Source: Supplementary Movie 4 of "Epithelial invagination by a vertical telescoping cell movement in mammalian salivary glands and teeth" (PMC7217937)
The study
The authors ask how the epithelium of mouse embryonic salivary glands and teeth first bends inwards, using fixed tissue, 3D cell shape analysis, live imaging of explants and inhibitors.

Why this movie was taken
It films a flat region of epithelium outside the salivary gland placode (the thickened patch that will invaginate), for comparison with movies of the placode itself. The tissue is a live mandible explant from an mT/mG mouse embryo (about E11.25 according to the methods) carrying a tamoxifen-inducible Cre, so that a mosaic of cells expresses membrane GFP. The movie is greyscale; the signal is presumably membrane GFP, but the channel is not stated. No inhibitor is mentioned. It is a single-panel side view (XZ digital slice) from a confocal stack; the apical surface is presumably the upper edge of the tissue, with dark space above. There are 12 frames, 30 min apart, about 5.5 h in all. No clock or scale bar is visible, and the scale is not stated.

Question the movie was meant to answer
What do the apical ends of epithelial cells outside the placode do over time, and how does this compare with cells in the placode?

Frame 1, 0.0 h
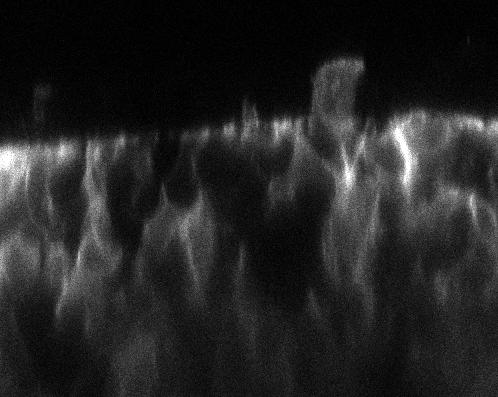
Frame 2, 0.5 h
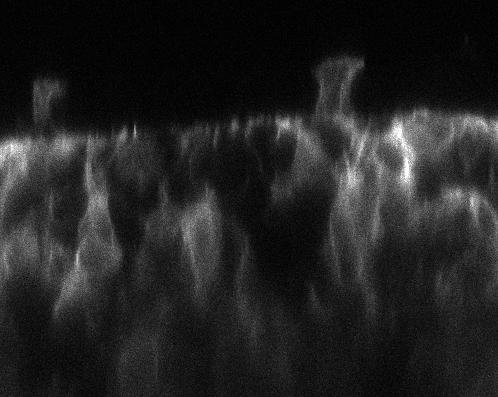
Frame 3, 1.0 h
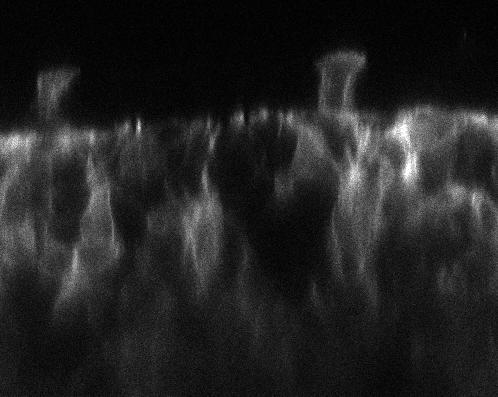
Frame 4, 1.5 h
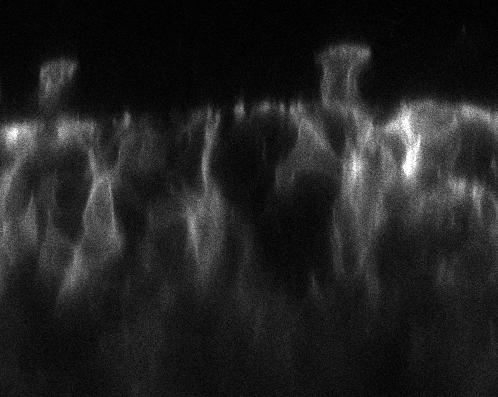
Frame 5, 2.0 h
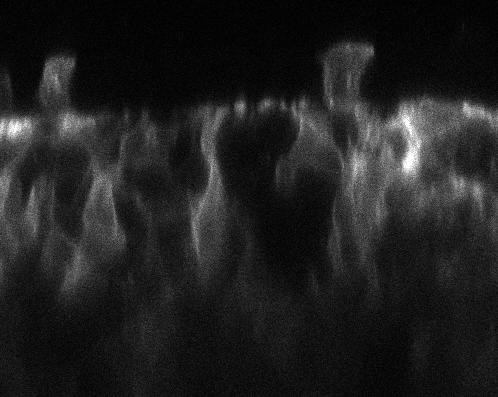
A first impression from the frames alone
One apical lip lengthens over the same neighbour for 5.5 h on a flat, non-folding sheet. Frames: the cap overhangs one side of the shaft from the start. The overhang is small in the first 2 h, clear by 4.0 h and a down-curving hook at 5.0-5.5 h, while the cell's height, upright shaft and lateral position hardly change. Known: centripetal apical protrusions are described for cells at the placode edge, so a non-placode cell is expected to lack a directed one. Inference: this could be a weak, undirected version of the same protrusion, or an apical cell spreading over its neighbours as early periderm or suprabasal cells do. A changing cut through the cap is the main alternative. Features on the other side of the slice look similar early and late, but the lip does not return to its early form, which weakly favours real growth.

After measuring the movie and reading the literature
Flat-sheet cell's top lip lengthens in one slice
In mouse mouth epithelium that is not folding, the top lip of one of the two labelled cells roughly doubles in length on one side in a side-view slice, which fits the slow, unaligned protrusions the authors already measured outside the gland placode, but a shifting slice explains it almost as well.

The question is whether a cell in flat oral epithelium, outside the salivary placode, really extends an apical lip on one side. The test that would decide it, the 3D cap at each time, cannot be run on a single slice, and one control here went against growth.

What is seen: in 1 of 2 labelled cells the right-hand lip lengthens from 11-15 px in the first four frames to 22-26 px in the last four, while the left lip does not grow and the tip droops. By the stricter mid-height measure it goes from 0.14 to 0.30 of cell height. The rise is uneven, with 4 of 11 steps negative, and my first measure missed it because its window overlapped the lip. The same kind of measure in Movie 1 finds 2 of 2 arrowed placode lips lengthening and shortening, between 0.18 and 0.55 of height, so this cell ends low in their range.

What counts against real growth: the slice is not stable. The second labelled cell brightens and then vanishes, and its overhang falls by 7-11 px between frames 3 and 5, as large as the growth claimed. The main lip's length also correlates with that cell's loss (rho -0.60). In favour, the rise with time survives controlling for that proxy (0.89) and for wall contrast (0.92), and the steps do not track either. I put real growth at about 50% and a changing cut at 40%.

The dark space above the bright line is probably unlabelled epithelium, since in Movie 1 the dotted line runs along cell bases (inference). The neighbours are then invisible, and 'the same neighbour' is untestable. Direction relative to the placode and the cause are untested too.

The source paper covers most of this. It counts flat-region protrusions, finds no significant orientation, and plots a slower cycle, about 365 against 220 min. Supplementary Fig. 3a shows this very cell with its lip enlarging. Only the legend's 'essentially non-motile' sits awkwardly with it. By eye the panels are movie frames 1, 3, 5, 7 and 9 but labelled 30 min apart, so the movie may span 2.75 h, not 5.5 h.

PMC4784948 describes similar protrusions on tooth shoulder cells; five searches found no separate account of flat-region lips.

Verdict: the observation holds in the slice for one cell, its cause is open, and it is an example of behaviour the paper already reports.

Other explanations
1) Changing cut through, or rotation of, a roughly constant 3D cap: about 40%. For: the second cell enters and leaves the plane; its overhang changes by 7-11 px without lip growth; the first frame looks like a grazing cut (interior/wall 0.77); lip length tracks the second cell's loss. Against: the largest lip step (frames 8 to 9, +6 px) has no change in interior/wall ratio, whose jump came a step earlier with the lip -1 px; the left lip shows no matching trend. An asymmetric cap could still do it.
2) Periderm, suprabasal or delaminating spread: about 7%. For: tip curves down sideways. Against: a full-height shaft is kept in 12 of 12 frames; no markers, so not excluded.
3) Display or depth brightening alone (cap reference 86 to 112-121): about 3%. Against: the rise survives a brightness-relative threshold, though less cleanly (rho 0.81).
Placode-directed growth: untestable, direction not given.

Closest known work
Nearest: PMC7217937 (source, opened): pictures this cell and measures how common, how long and how slowly cycling flat-region protrusions are. Left over as new: only a lip-length curve for one cell in one slice.
PMC4784948 (opened): tooth shoulder cells extend dynamic apical protrusions toward the midline; same kind of structure, but at the placode.
PMC9742543 (opened, keyword passages): review restating vertical telescoping; no flat-region protrusions in the passages read.
PMC11192418 (opened, keyword passages): dental epithelium live imaging citing the source; no flat-region lip in the passages read.
PMC8995095 (not opened, abstract only): lateral protrusions in chick neuroepithelium; different tissue.

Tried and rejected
First shaft window (24-36 px below top) gave almost no growth because it included the lip at frames 8-9; replaced by narrowest-waist and mid-height measures. The 0.5 relative threshold broke into the hollow shaft and was dropped. One script failed and was rerun. I had said the largest lip step coincides with a change in wall contrast; checked and withdrawn. Second-cell overhang is usable only in about frames 2-8; later values are segmentation failures. No µm conversion: no scale. The first reader's stable-slice argument is rejected because the second cell leaves the slice. The bright line as apical surface is doubtful: in Movie 1 the dotted line runs along cell bases, so it is probably the lamina/mesenchyme edge (inference). Movie 1 frames 1-5 are one repeated still.

